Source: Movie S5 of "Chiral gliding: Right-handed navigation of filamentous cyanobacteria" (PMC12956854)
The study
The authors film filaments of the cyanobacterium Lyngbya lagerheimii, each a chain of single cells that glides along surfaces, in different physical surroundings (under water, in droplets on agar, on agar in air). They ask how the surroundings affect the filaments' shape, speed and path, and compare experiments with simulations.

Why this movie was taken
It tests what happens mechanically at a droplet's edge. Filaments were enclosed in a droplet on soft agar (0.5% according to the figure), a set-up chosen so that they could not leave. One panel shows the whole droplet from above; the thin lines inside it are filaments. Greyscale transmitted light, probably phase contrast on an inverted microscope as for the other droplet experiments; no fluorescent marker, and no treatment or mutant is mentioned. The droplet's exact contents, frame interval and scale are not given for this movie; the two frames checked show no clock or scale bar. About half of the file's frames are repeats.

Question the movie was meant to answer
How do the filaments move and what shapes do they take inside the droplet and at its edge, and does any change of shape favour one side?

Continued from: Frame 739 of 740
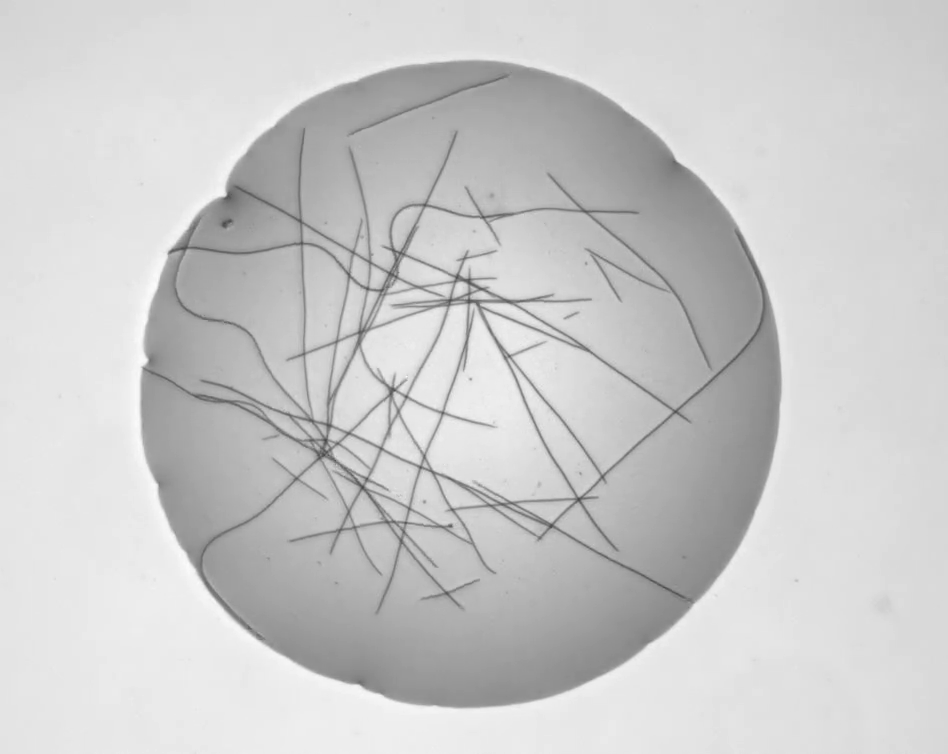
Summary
Each Lyngbya filament is a flexible chain of cells that glides along its length, with thrust probably spread along the chain, so a blocked front can be compressed from behind. No clock is given, so times are frame numbers. At frame 1 many filaments are looped and cross freely. By frame 83 they have mostly straightened, and their crossings have gathered into starburst hubs. The central hub lasts to frame 739 while filaments slide through it. From the first frames on, chains glide to the rim, bend along it and withdraw along their own axis, probably by reversing. Between frames 173 and 201 a chain held at the upper-left rim buckles into an S, relaxes when its tip backs off and buckles again on return; other chains repeat this at the upper-left and top rims (frames 293–363). One chain crosses the droplet, is blocked at the right rim (frames 435–551) and buckles into a large S, and by frame 737 it has crossed back and buckled at the left rim. Another shuttles between the top and lower-left rims, its two ends moving together (frames 622–701). No filament is seen to escape.

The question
The movie answers the shape and motion part clearly and the sidedness part only partly. Filaments glide lengthwise, shuttle back and forth, and at the edge stay straight, curl along the rim or buckle into an S or U. Bends that grow while a tip is held and shrink when it backs off (frames 173–205 and 315–347) are the best evidence for compression, supported by the large S. No preferred side is clear: more edge curls turn left of heading than right, but right turns occur at several places (frames 155–175, 363 and 541). These turns follow approach angle, and the S curves both ways. In the same paper's Movie S2, filaments that do leave a droplet turn consistently right out on the agar, and nothing like that right turn dominates here, so that handedness probably needs contact with agar outside the droplet. Few chains, some counted repeatedly, cannot exclude a weak bias.

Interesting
1. Filaments gather into lasting hubs yet keep sliding through them (frames 175–739). Loops or slime may hold crossings together; persistence is clear, mechanism uncertain. Staining slime, imaging hubs in depth and diluting filaments would test this.

2. Some buckles vanish as soon as the tip leaves the rim (frames 187–205), but others stay: the U-bend remains after its outer end pulls back (frames 551–645), and the large S stays nearly in place while its chain glides out along it (frames 645–737). Slime, drag or crossing neighbours may hold a curved track against elastic straightening. I am moderately confident of the behaviour, less of the cause. Labelling slime and checking whether other filaments follow the empty track would help, as would cutting a bent filament with a laser and watching whether it recoils.

3. Early loops mostly straighten as the droplet spreads (its area grows by about a sixth by frame 181, then stays nearly fixed) and its dark lens-like shading fades throughout. The droplet is probably flattening and may press filaments toward the agar, which could change curvature, but crowding or simple gliding could also explain it. I am unsure. Comparing droplets of fixed, measured depth, or refilling one during filming, would separate these.

